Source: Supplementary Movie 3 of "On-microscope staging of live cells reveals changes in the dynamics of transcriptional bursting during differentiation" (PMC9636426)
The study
The authors film transcription of the mouse α-globin gene in live erythroid cells made from mouse embryonic stem cells in embryoid bodies, and stage each cell on the microscope by antibody staining of the surface markers CD71 and Ter119.

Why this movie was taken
It is one of four example cells (Movies 1-4) from day 6 of differentiation. One Hba-a1 allele carries 24 PP7 repeats; PP7 coat protein fused to GFP (PCP-GFP) binds the RNA, so a transcription site appears as a nuclear spot. (A) GFP movie, greyscale; the red circle marks the transcription spot. Other GFP foci can occur in the cytoplasm and are not measured. (B) Intensity of the circled spot, arbitrary units, against time, 0-60 min. (C) Still maximum projections of CD71, PCP-GFP and Ter119, taken after filming. (D) CD71 against Ter119 intensity; red dot, this cell; open circles, all cells. Spinning disc confocal, 30 slices 0.5 µm apart, every 2.5 min for 1 h. No scale bar.

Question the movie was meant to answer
How does α-globin transcription in a single staged cell behave over one hour?

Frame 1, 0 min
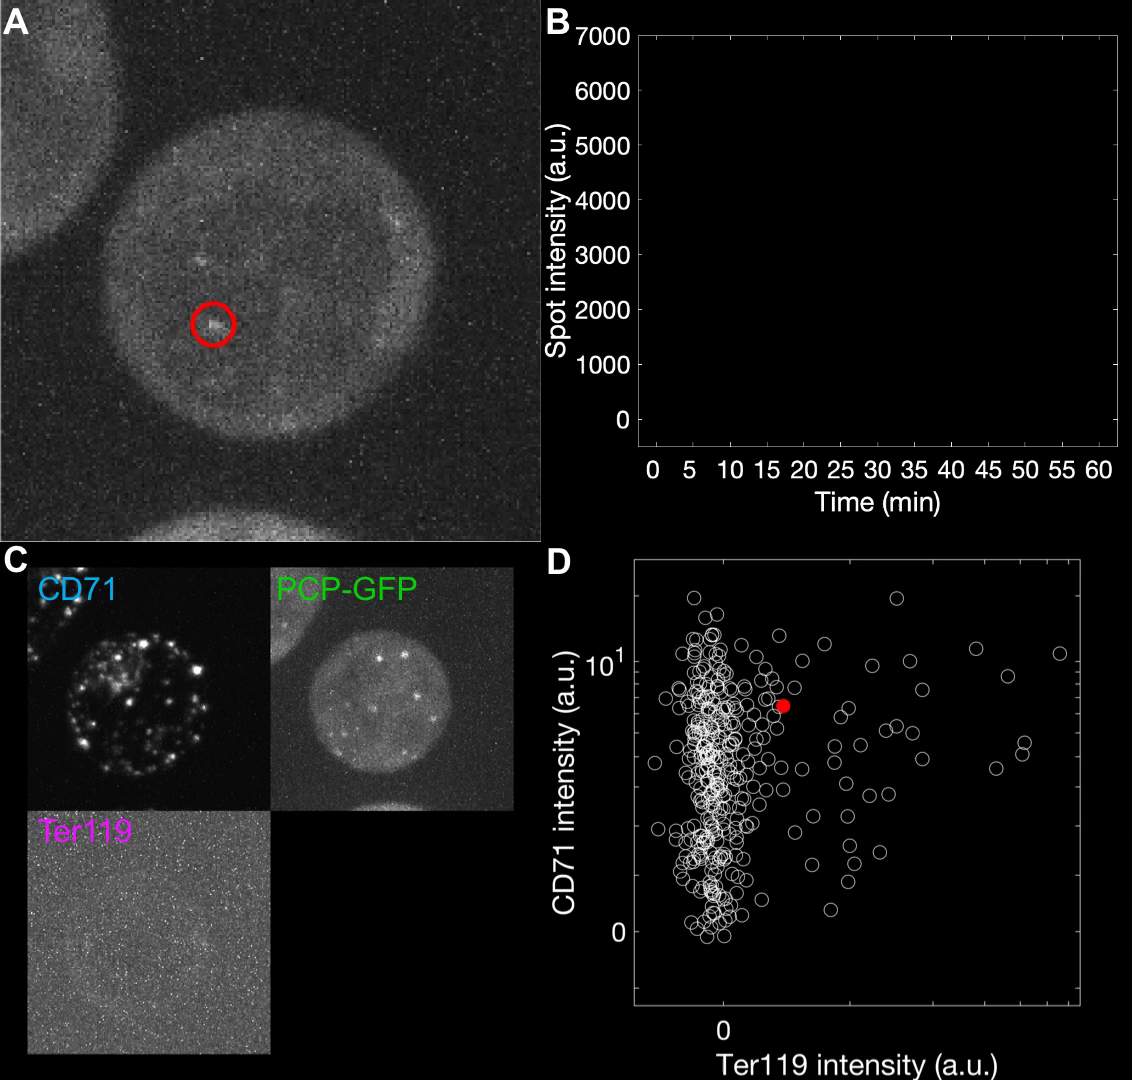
This is an erythroid precursor switching on the genes that will fill it with haemoglobin. From other work, GATA1, TAL1 and KLF1 act through distant enhancers that contact the α-globin promoters, and polymerases then fire in bursts separated by pauses. Here one Hba-a1 allele makes RNA carrying PP7 hairpins. PCP-GFP binds these as they emerge from polymerase, so the spot's brightness reports how much nascent RNA sits at the gene, rising with initiation and falling as transcripts are finished and released. Following it for an hour tests whether this allele fires steadily or in pulses.

The cell looks committed but immature. CD71, the transferrin receptor that brings in iron for haem, is abundant in puncta, probably surface clusters and endosomes, whereas Ter119, a later marker, is barely above background. The large, slightly darker interior is probably the nucleus, with unbound PCP-GFP brighter in the thin cytoplasm around it.

The allele already holds some nascent RNA, seen as a small, modest focus inside the circle, so filming probably begins during weak activity or partway through a burst; no intensity is plotted yet. A fainter focus nearby is not the measured site, and its identity is unclear; only one allele carries PP7.

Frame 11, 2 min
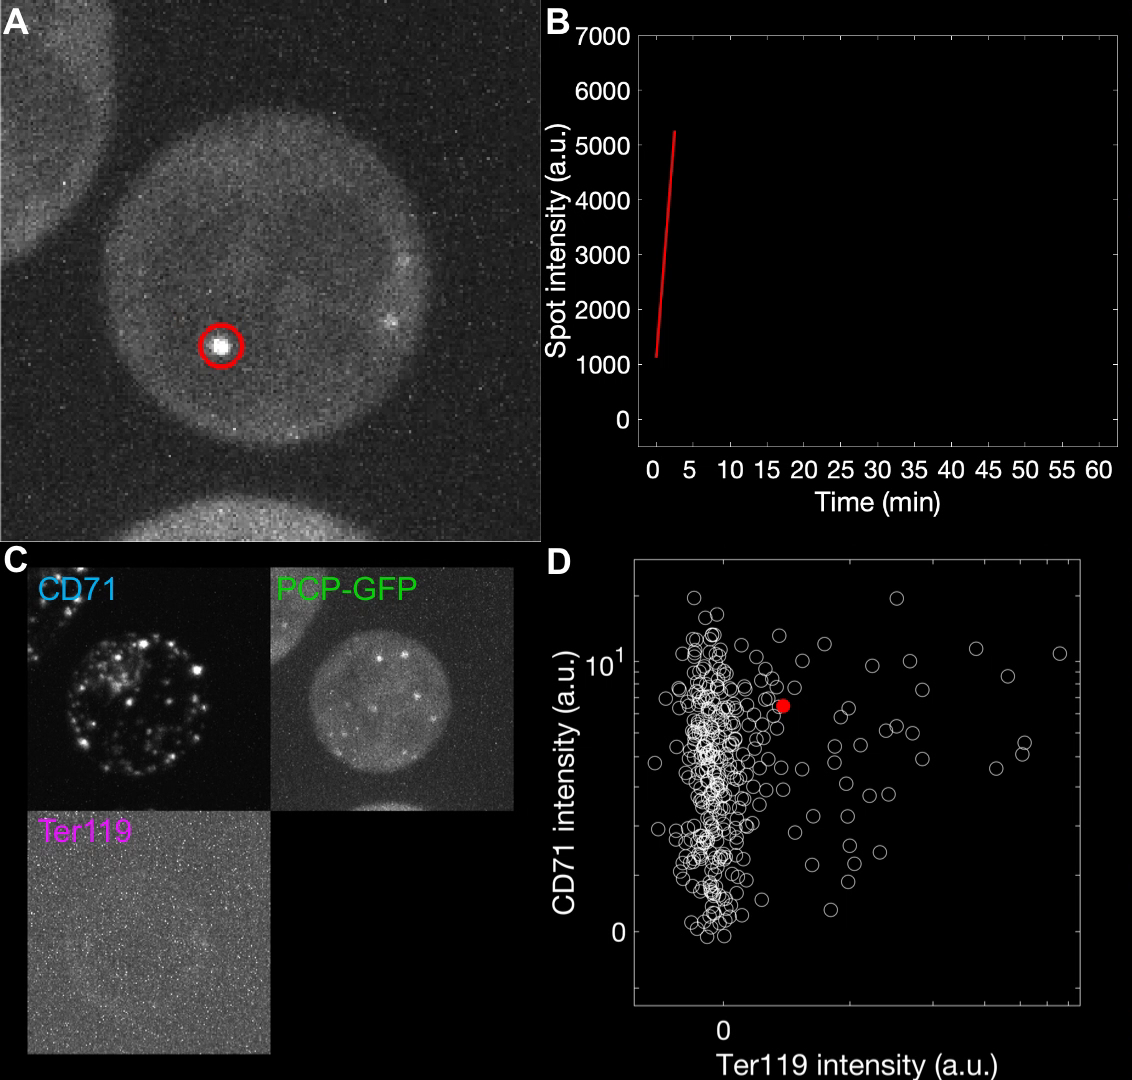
The α-globin allele has surged into strong transcription. Its nascent RNA signal climbs almost fivefold, from about 1,100 to 5,200 units, between two successive samples 2.5 min apart, and the spot is now compact and far brighter than the nucleoplasm. Hba-a1 is short, so a polymerase at the 2.6 kb/min measured for a human β-globin reporter (PMC4210818) would probably cross gene and repeats within a minute or so. A rise this fast therefore suggests that several polymerases started in close succession, loading RNA faster than it was released. Slower release of finished transcripts could add to it, since in that reporter they stay about 2 min at the 3' end, and the straight line only joins two samples, so the true onset is hidden.

This favours the opening signal being weak activity or the start of a burst, not its tail. The fainter neighbouring focus can no longer be seen; it has faded or left the imaged plane. Two foci near the opposite edge, probably cytoplasmic, may be tagged RNA or PCP-GFP clusters.

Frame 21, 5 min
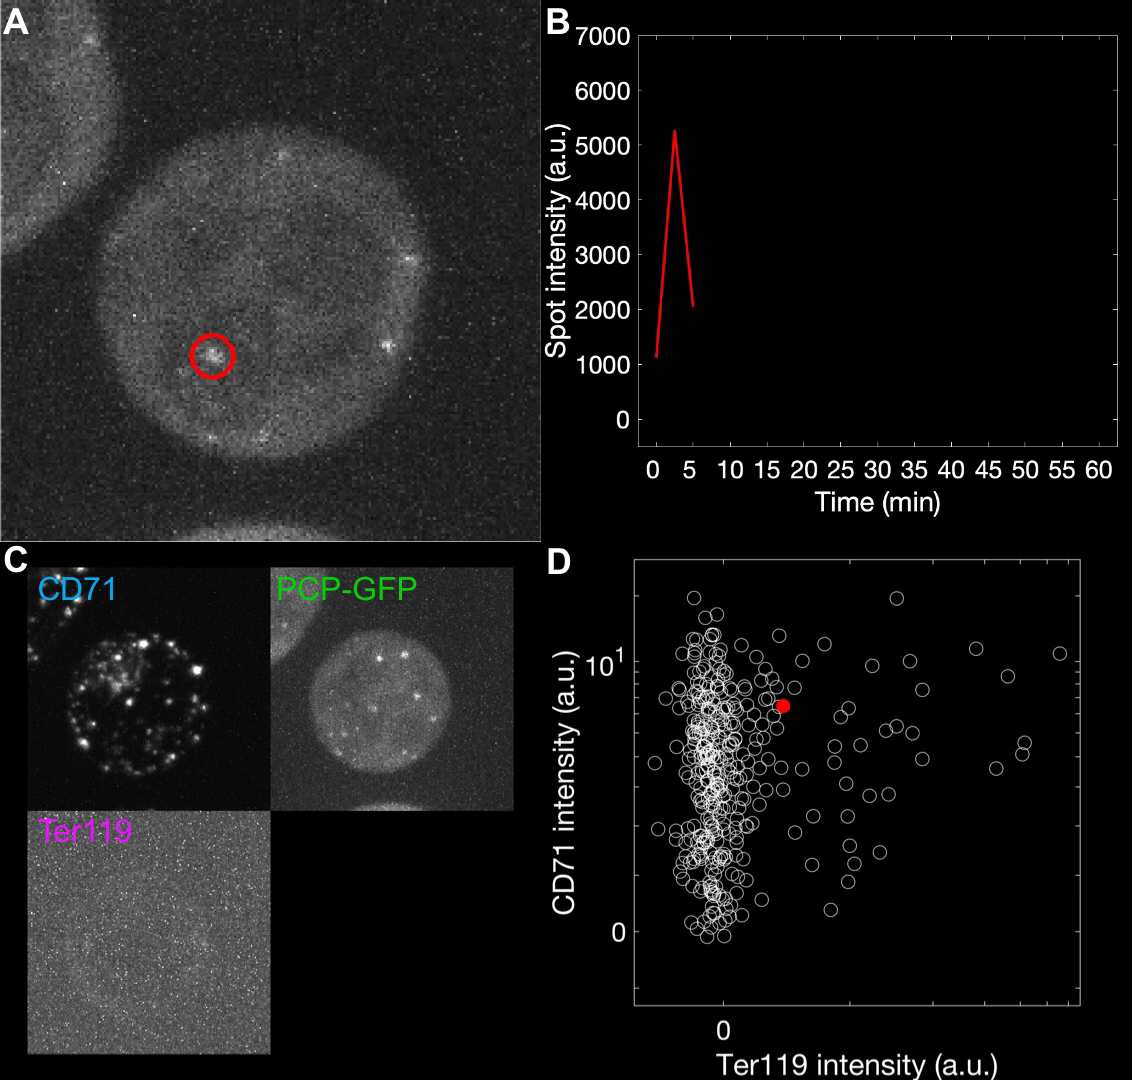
The α-globin allele has dropped back from its surge: nascent RNA falls about 60%, from roughly 5,200 to 2,050 units, in one 2.5 min step. Polymerases have probably stopped starting as often, while those already on this short gene finish and their tagged transcripts leave. Losing this much so quickly implies that most transcripts stay at the site for only a few minutes, so the reporter can follow rapid changes in firing. The allele is not silent, because a dimmer, less compact focus remains, still above its opening level. Some polymerases may still be initiating, or late transcripts may await release.

Bleaching is an unlikely cause, since the two peripheral foci stay visible while the gene's spot dims. Their persistence also fits cytoplasmic particles independent of the allele's momentary output. Other faint foci now lie near the cell edge, but nothing links them to RNA just released. A sharp rise and fall favours pulsed firing, though one sample defines the peak.

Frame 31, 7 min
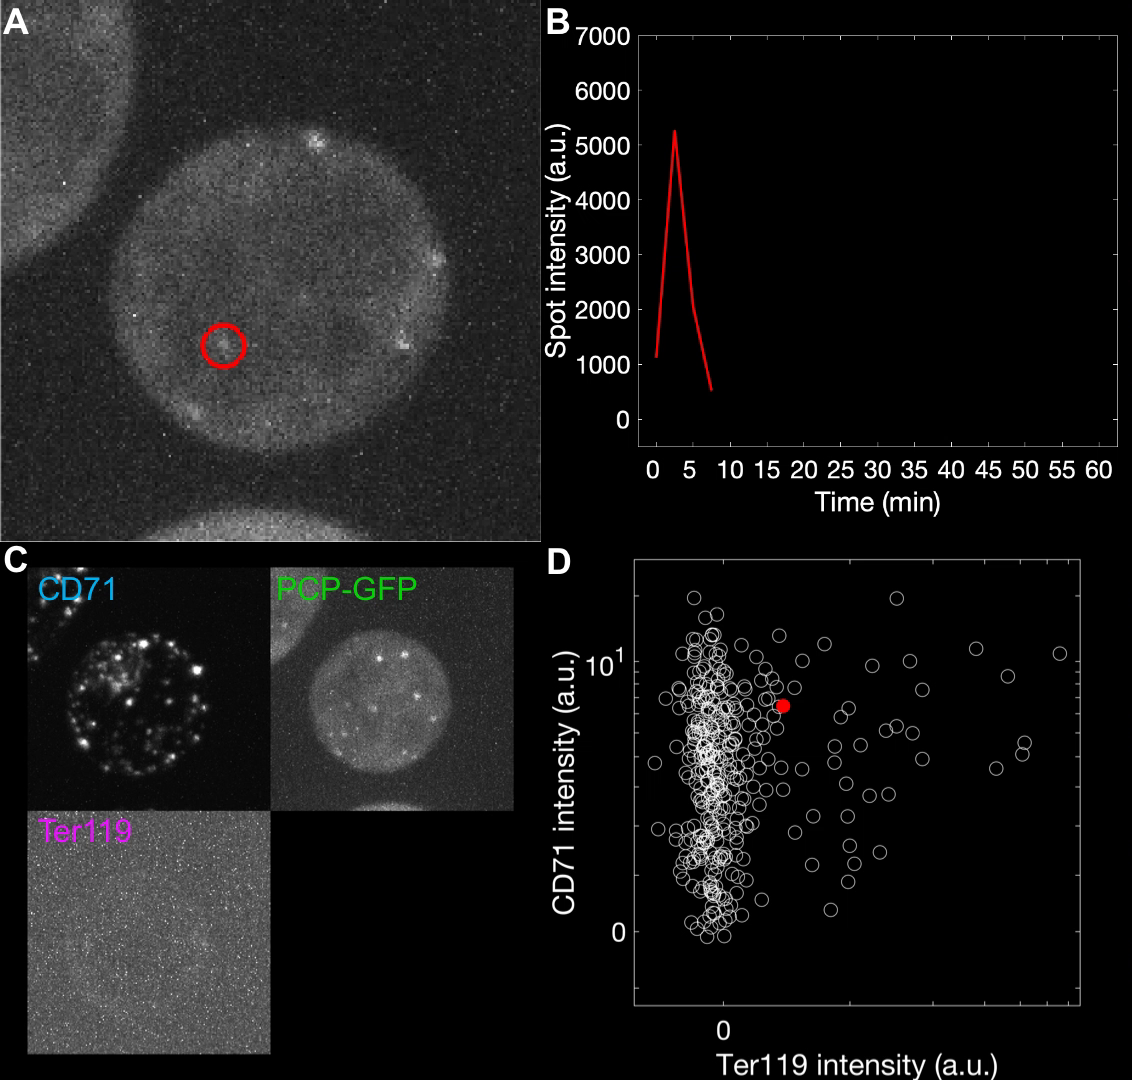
The α-globin allele has lost most of its nascent RNA. The PP7 signal falls another 75%, from about 2,050 to 520 units, to below its opening level, leaving a faint smudge in the nucleus. The fractional loss is at least as large as in the previous step, so the gene is not settling at an intermediate rate. New starts have probably become rare or stopped while the last polymerases finish and their RNAs leave, which weakens the earlier idea of continued initiation. The smudge still stands clearly above the surrounding nucleoplasm, so it is probably a few remaining transcripts and not just unbound PCP-GFP.

The rise and fall fit within about 7.5 min, as expected for a short burst. Bleaching remains a poor explanation: the two side foci look somewhat dimmer, but a focus at another part of the cell edge is brighter. That one is probably a cytoplasmic particle, perhaps moving into better focus. Whether this is a brief pause or a longer silence cannot yet be told.

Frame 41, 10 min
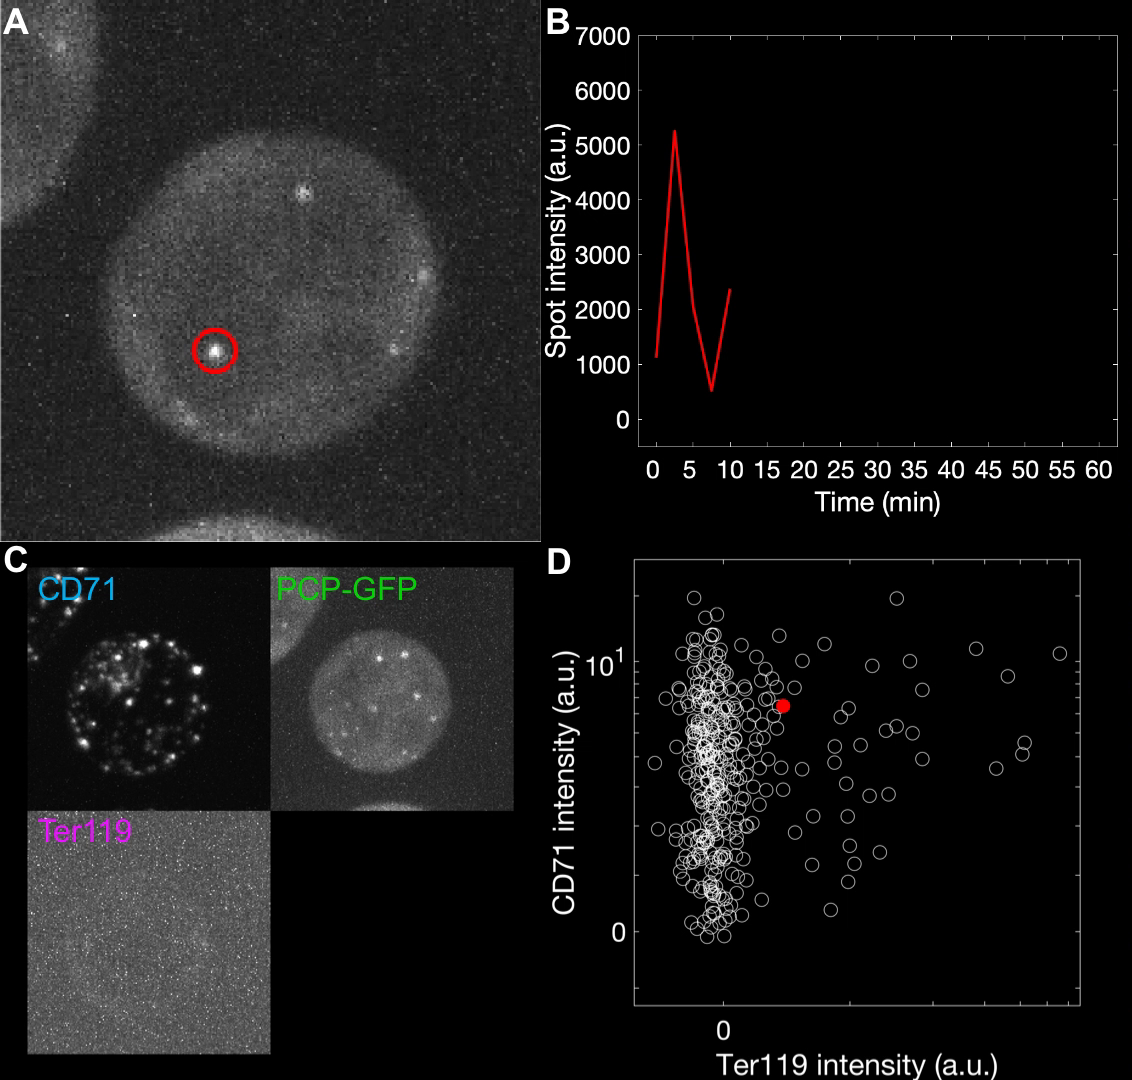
The α-globin allele has started firing again: nascent RNA climbs more than fourfold, from about 520 to 2,350 units, and a compact focus returns at the same place in the nucleus. New polymerases must have initiated since the last sample, so the low state was a brief pause, with low signal caught at only one time point. The recovery also rules out bleaching as the cause of the fall. This second pulse has so far reached less than half of the first peak, so fewer polymerases are probably loaded, though the signal may still be rising. Such quick re-firing suggests that the promoter stayed permissive, perhaps with its transcription factors still bound or enhancer contact soon renewed; the movie cannot distinguish these.

A focus was at the cell edge and one now appears well inside the outline, about an eighth of a cell diameter inward, while the gene keeps its place. It could be the same particle moving in the cytoplasm, or a second one entering the imaged plane.

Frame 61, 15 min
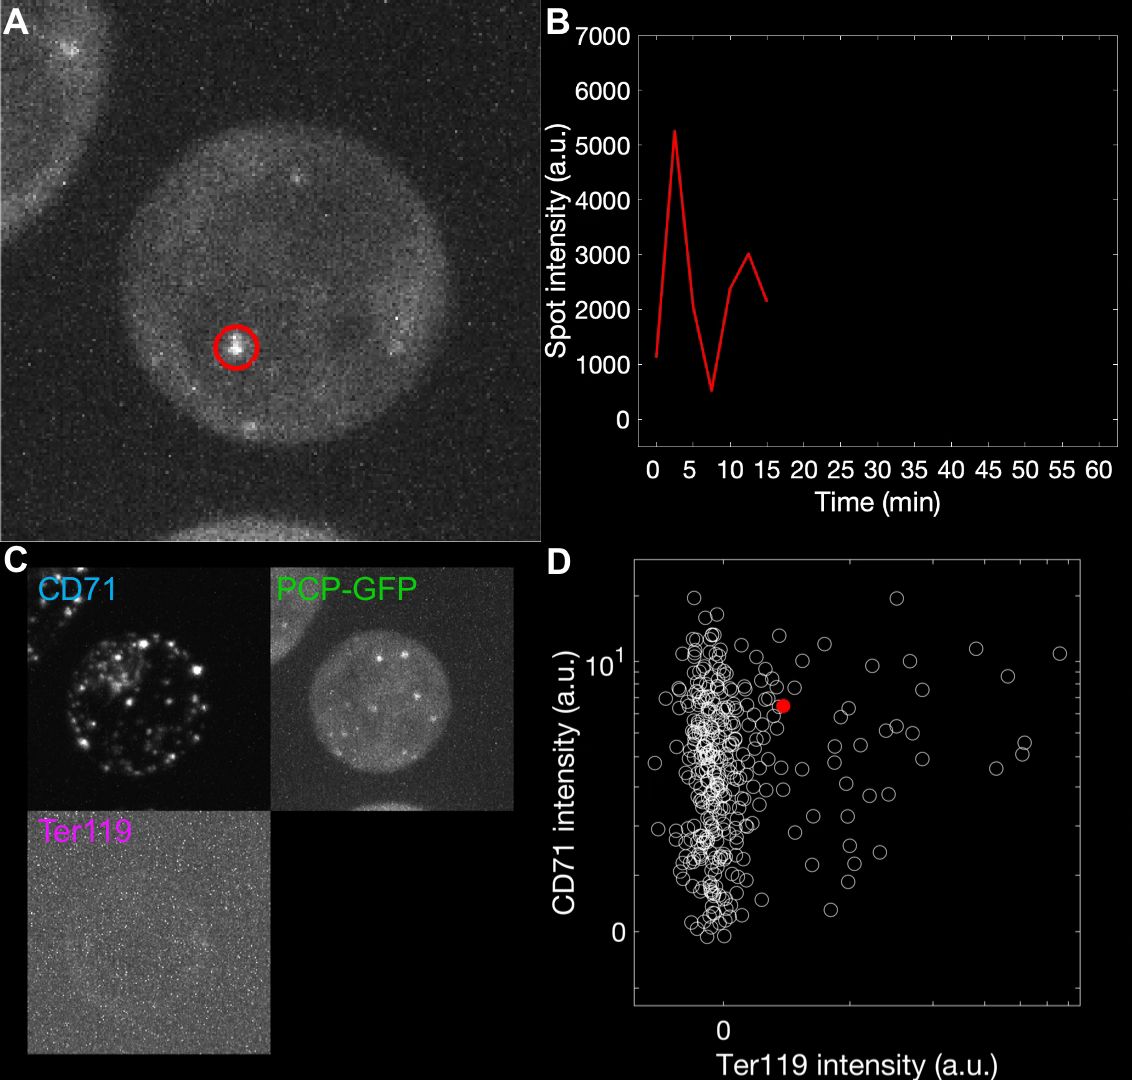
The α-globin allele is sustaining its second pulse at a lower level than the first. Nascent RNA creeps up from about 2,350 to 3,000 units at 12.5 min, then eases to about 2,150. If transcripts leave within a few minutes, as the earlier collapse implied, three successive samples above 2,000 mean polymerases are still being loaded, nearly balancing release. The latest loss is under 30%, against 60% and 75% per step before, so the gene is probably initiating at a moderate rate rather than shutting off. With one declining sample, this could also be measurement variation or the start of a fall. The two pulses therefore differ in height and breadth, which argues against a fixed on-level.

The site now looks slightly elongated, perhaps two-lobed. Replicated sister alleles, a stretched locus, RNA just leaving the gene or movement during imaging could each explain this, and one frame cannot decide. Several peripheral foci have meanwhile faded and another has appeared at the cell edge, consistent with mobile cytoplasmic particles.

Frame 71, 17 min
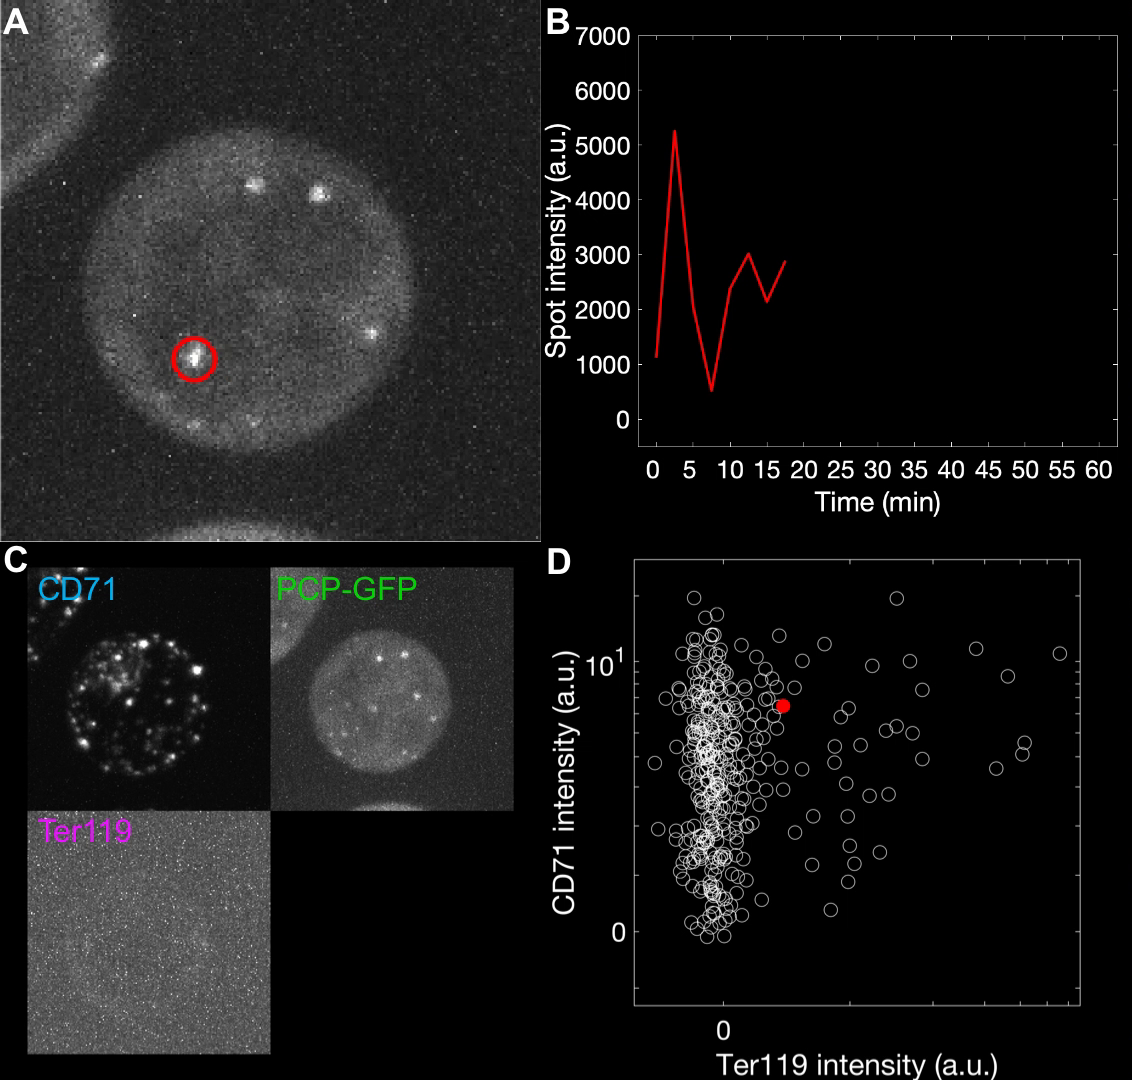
The α-globin allele keeps its second pulse going. Nascent RNA recovers by about a third, from roughly 2,150 to 2,900 units, so the dip at 15 min was not the start of shutdown. Because transcripts seem to leave within minutes, four successive samples between about 2,100 and 3,000 units require continued initiation. Polymerases are probably starting in small, irregular groups around a moderate rate, although changes this size could partly be measurement variation. The earlier near-complete emptying was much larger, so it still stands as a real pause.

The site keeps its place within the nucleus while the whole cell shifts, so the gene itself has barely moved. It remains slightly elongated but now has one main bright core, which gives little support to separated sister alleles. Several foci near the cell periphery are brighter too; they are probably cytoplasmic particles entering focus as the cell shifts, rather than newly exported α-globin RNA.

